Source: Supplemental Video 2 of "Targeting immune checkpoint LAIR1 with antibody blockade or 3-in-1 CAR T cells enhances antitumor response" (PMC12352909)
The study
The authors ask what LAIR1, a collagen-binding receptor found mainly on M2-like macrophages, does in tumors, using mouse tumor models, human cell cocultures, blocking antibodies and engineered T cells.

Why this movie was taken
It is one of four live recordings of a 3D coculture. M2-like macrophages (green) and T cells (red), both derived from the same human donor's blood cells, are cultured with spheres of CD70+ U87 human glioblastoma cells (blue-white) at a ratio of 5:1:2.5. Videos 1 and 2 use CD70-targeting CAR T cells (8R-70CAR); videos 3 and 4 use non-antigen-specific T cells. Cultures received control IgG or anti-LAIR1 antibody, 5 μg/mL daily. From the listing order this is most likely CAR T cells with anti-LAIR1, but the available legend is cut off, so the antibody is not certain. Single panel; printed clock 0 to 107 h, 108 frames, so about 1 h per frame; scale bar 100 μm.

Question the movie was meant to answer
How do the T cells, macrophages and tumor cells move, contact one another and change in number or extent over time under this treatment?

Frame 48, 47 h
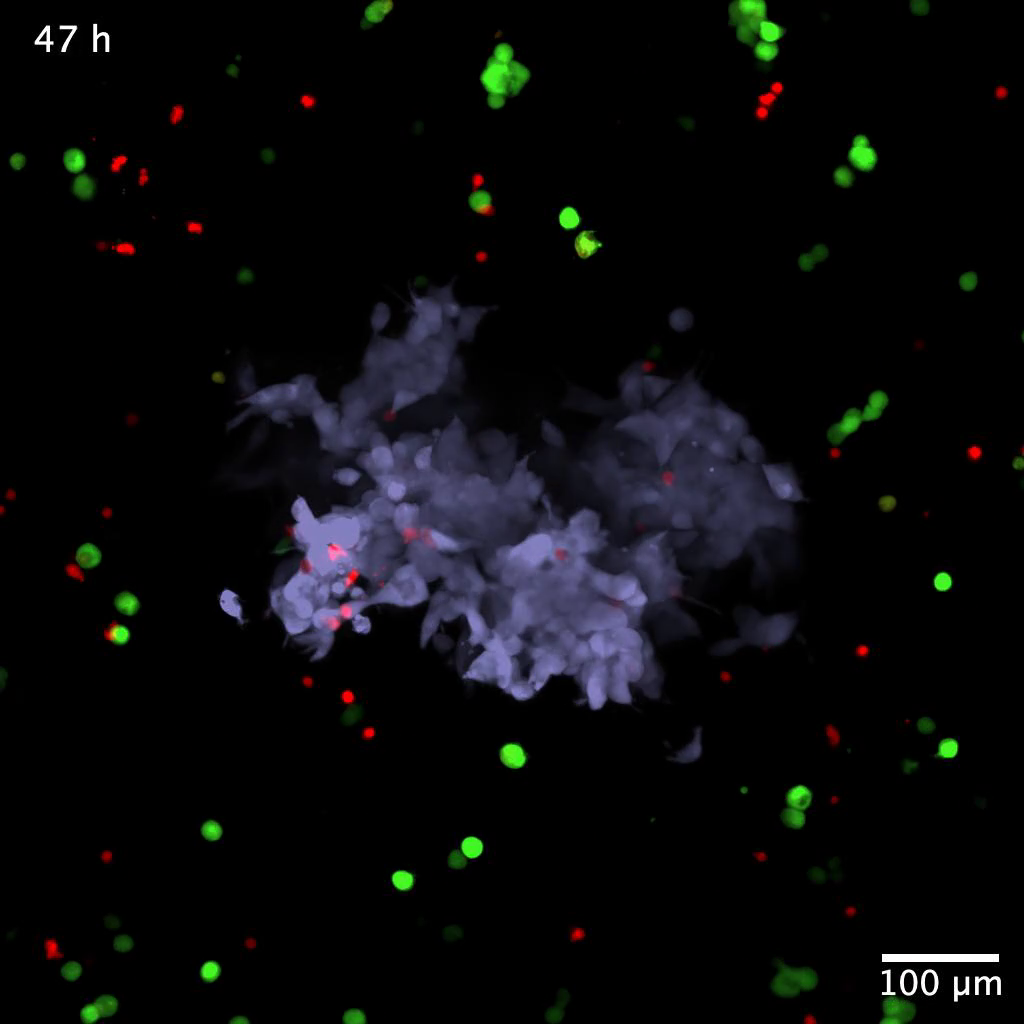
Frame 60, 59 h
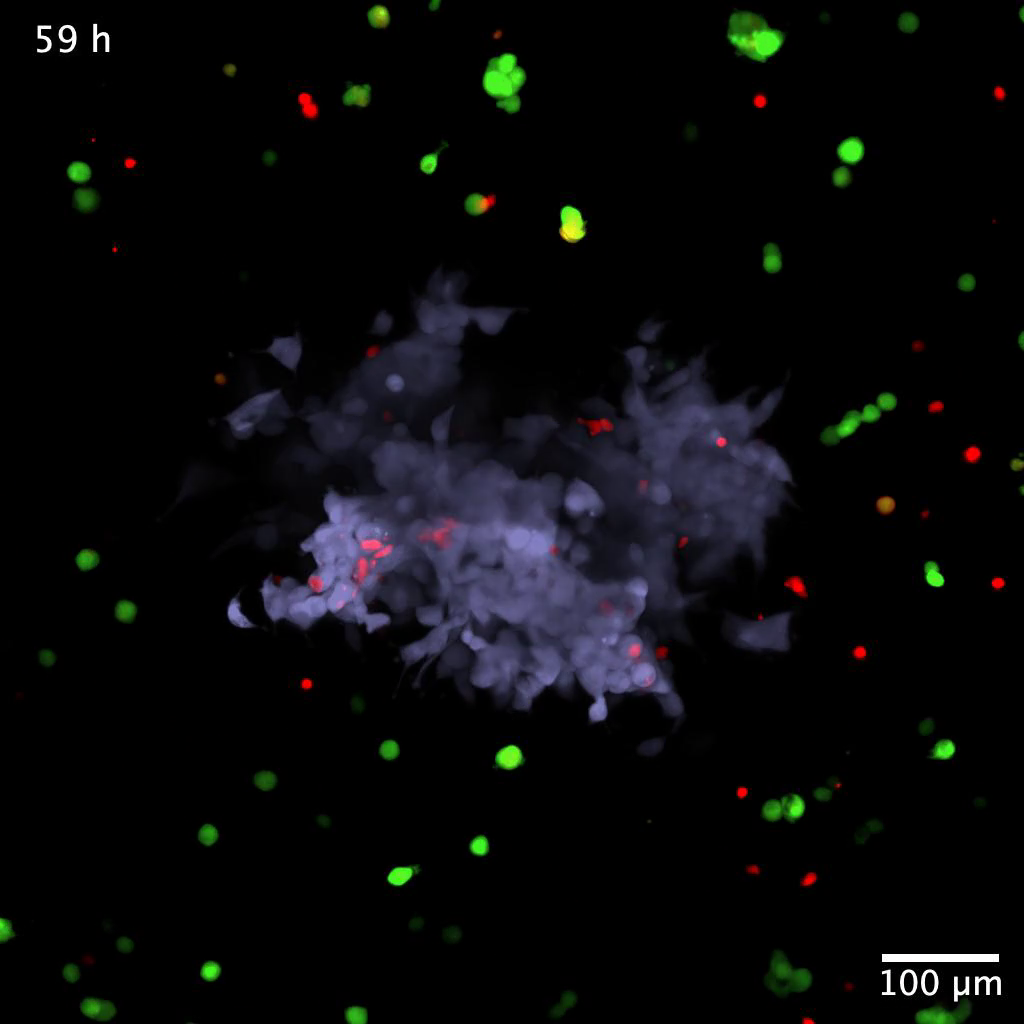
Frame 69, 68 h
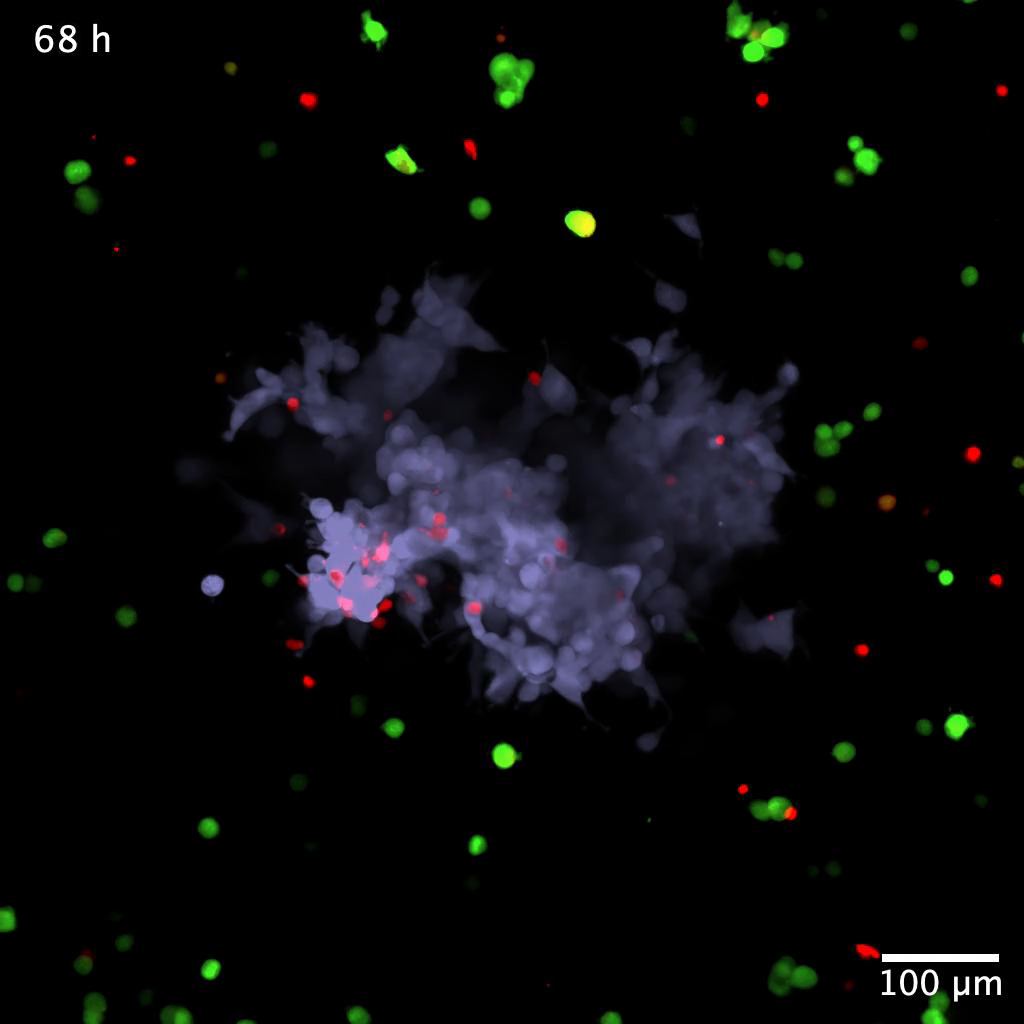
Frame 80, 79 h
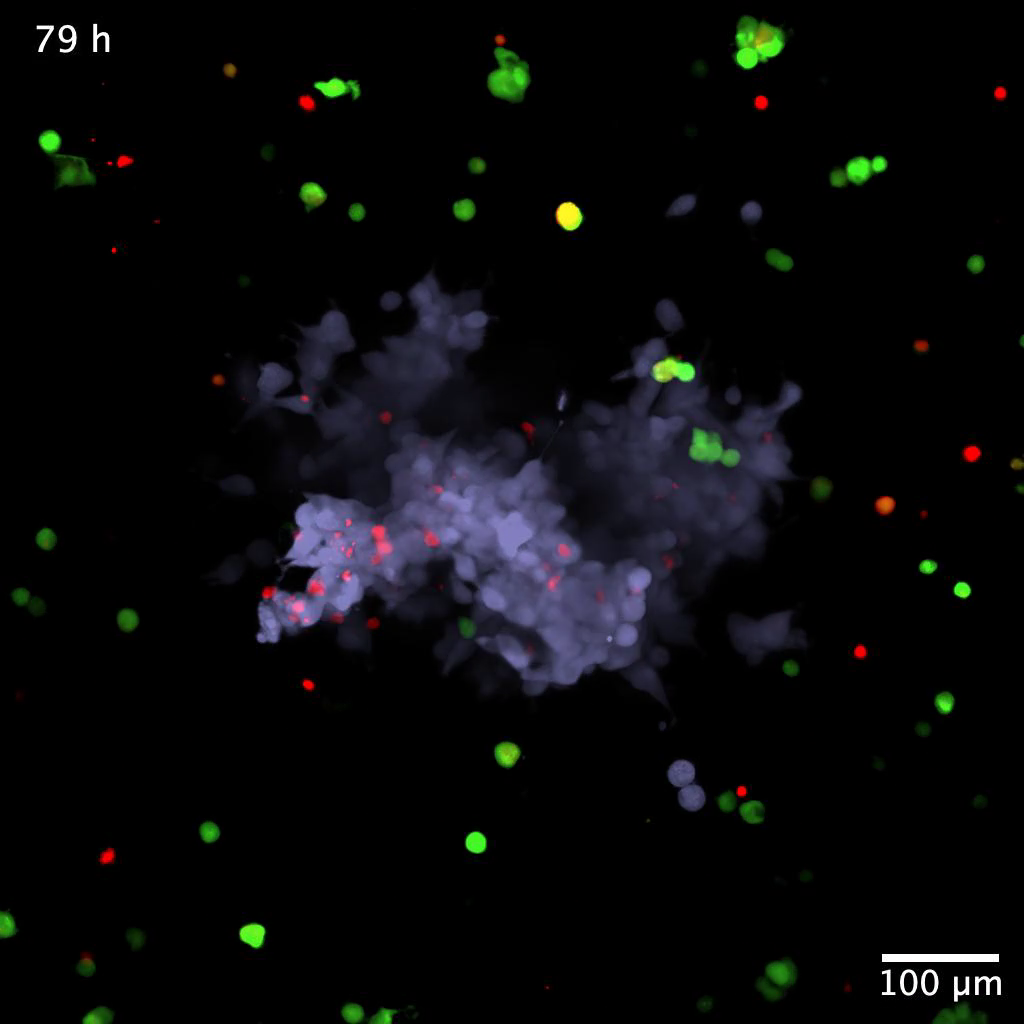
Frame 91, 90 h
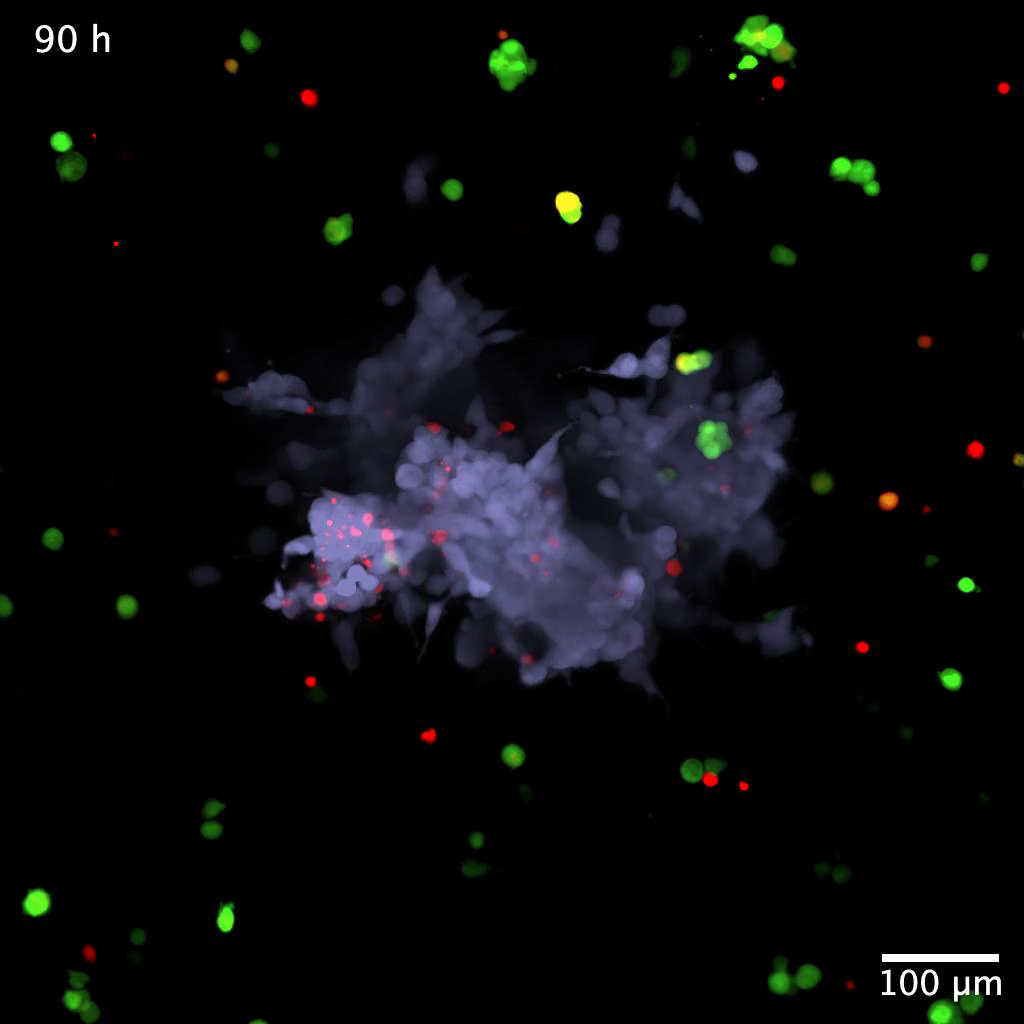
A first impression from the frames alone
A long-parked macrophage group moves in and settles where an inert T-cell body had been. Seen: a chain of about four or five macrophages stays nearly in place from about 51 to 67 h, then crosses roughly 100-130 μm (read from the contact sheets) between about 68 and 76 h. It stops over the patch of lobe where a round T-cell body had sat still since about 59 h. That body disappears at 72-73 h while one macrophage briefly carries T-cell signal. The group then stays there for about a day. Established: dying cells can release find-me signals that attract macrophages, which then engulf them. Inference: the tumor-resident corpse, more than the tumor itself, may have drawn the group, so one way M2-like macrophages enter the tumor could be to clear failed T cells. The notes describe the overlap and loss, but not the prior standstill, the switch to directed movement or the matching resting place.

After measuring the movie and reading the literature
Macrophage group enters tumor, covers still T cell
In one event in one of four movies, five macrophages that had sat beside a lab-grown brain tumor for most of a day moved about 0.1 mm onto it and covered a motionless T cell that then vanished; the path cannot show whether the T cell or the tumor drew them, and other macrophages reach tumors where no such T cell is seen.

The claim that the T cell drew the macrophages is untested where it matters (no death marker, no depth, no perturbation), and the tests that could be run do not support it. The event itself is real, once: 1 group in 1 of 4 movies.

Five macrophages lined up beside the right lobe by about 47 h and held still (scatter 1.5 µm, f48-62). They shifted about 25 µm inward at 64-66 h, paused about 94 µm from a round red T cell on the lobe, then moved 9, 23 and 49 µm in successive hours. At 72 h they lay over that T cell, which had appeared at 59 h and stayed within 2 px without fading. At 73 h the whole group was back at the tumor edge, 34 µm out, with red signal in one macrophage; by 74 h the red was gone and the group went back in. It stayed about 9 µm from the spot until 90 h, then drifted, and was lost after 104 h. The field did not shift.

Direction cannot separate causes: from the start point, T cell and tumor center lie 5 degrees apart. The pause with the T cell already present argues weakly against steady attraction. The body may not have been dead: a T cell sat still beside this same chain for at least ten hours, was ignored, and left shortly before the body appeared; it could be the same cell. Of nine stationary red bodies on this tumor that ended, only this one had a newly arrived macrophage; 0 of 16 eligible in the other three movies did. Conversely, 0 of 10 lasting macrophage appearances on tumor across the four movies came to a persistent red body, although that screen misses stepwise arrivals such as this one. In favor of attraction: the landing on the body (chance overlap 10-20%, lower for the resting distance), the loss on contact, and the long stay.

Pick-up is plausible but unproven: red is gone within about two hours, whereas a nearby orange macrophage keeps red for 66 h, and images are 150 µm projections.

The paper does not describe this; it plots only projected T cell-macrophage overlap (Fig 3I). Its legend and Fig 3F show this movie is the IgG control, not anti-LAIR1. Macrophages moving to corpses, several per corpse, are known (PMC7612538), as is spheroid infiltration without T cells (PMC6706153). What is left is one modest example. A death marker, z-stacks and counts would decide it.

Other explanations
1) Find-me attraction to a dying T cell (first reader), about 10-15%. FOR: landing accuracy, loss on contact, long stay. AGAINST: uninformative heading; 4 h pause 94 µm away with the body unchanged; 8 of 9 on-tumor stationary bodies ended without a macrophage within 25 px (many may be live cells that left); 0 of 10 other arrivals at a persistent red body; no death marker.
2) The body was a live T cell, about 50% (about identity; overlaps the others). FOR: it appears between f59 and f60, just after the T cell parked by the chain was at (819,484); 107 px = 91 µm in 1 h is within the speeds in Fig 3H; sameness inferred. AGAINST: 13 h within 2 px and round.
3) Towing by a spindle tumor cell at about (760-790,450-490), whose process reaches toward the chain at f66-72, about 15%. FOR: proximity, simultaneous movement. AGAINST: at f73 the group goes about 40 px past it; no link resolved.
4) Overlap at different depths, about 10%. FOR: 150 µm projection. AGAINST: body displaced about 10 px at contact, then red inside a green cell about 60 px away.
5) Daily dosing near 72 h displacing cells, under 5%: no field shift.

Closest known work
Nearest opened: PMC7612538 (passages): live tracking in Drosophila; macrophages sense and migrate to apoptotic cells, several per corpse, recruitment and uptake about 5-7 min; Jurkat corpses eaten in vitro. Same: approach then uptake. Differs: death and acid reporters, minutes not hours, no tumor. Left as new: only one unreported example of a macrophage group covering a still CAR T cell on a glioma cluster, without proof of death or uptake.
PMC8213124 (opened, passages): apoptotic blebs carry chemokines as find-me signals; mechanism, no tumor.
PMC6706153 (opened, passages): macrophages infiltrate mammary tumor spheroids and shuttle back and forth in matrix tunnels; entry and reversal with no T cells in the model.
PMC12494938 (not opened): live macrophage-T cell engagement in tumors. PMC9800583 (not opened): clearance of apoptotic lymphocytes via Axl/Mer. No hit in six topical searches described a macrophage group entering a tumor toward a dead T cell.

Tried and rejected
A check returned nothing; redone as checks. Field shift, splice and dosing displacement rejected at f66-78. Heading test uninformative. Macrophage displacement tracker not a valid null: it fails to recover the known group. Arrival screen also misses the known group (stepwise move) but recovers the visible yellow pair. Stationary-body screen recovers the known case, so its negatives count, at low numbers. Off-tumor hits (302,97) and (849,984): touching for hours before both vanish; dim fading body. A second red-retention control at (570,285) was misplaced and read no signal; discarded.

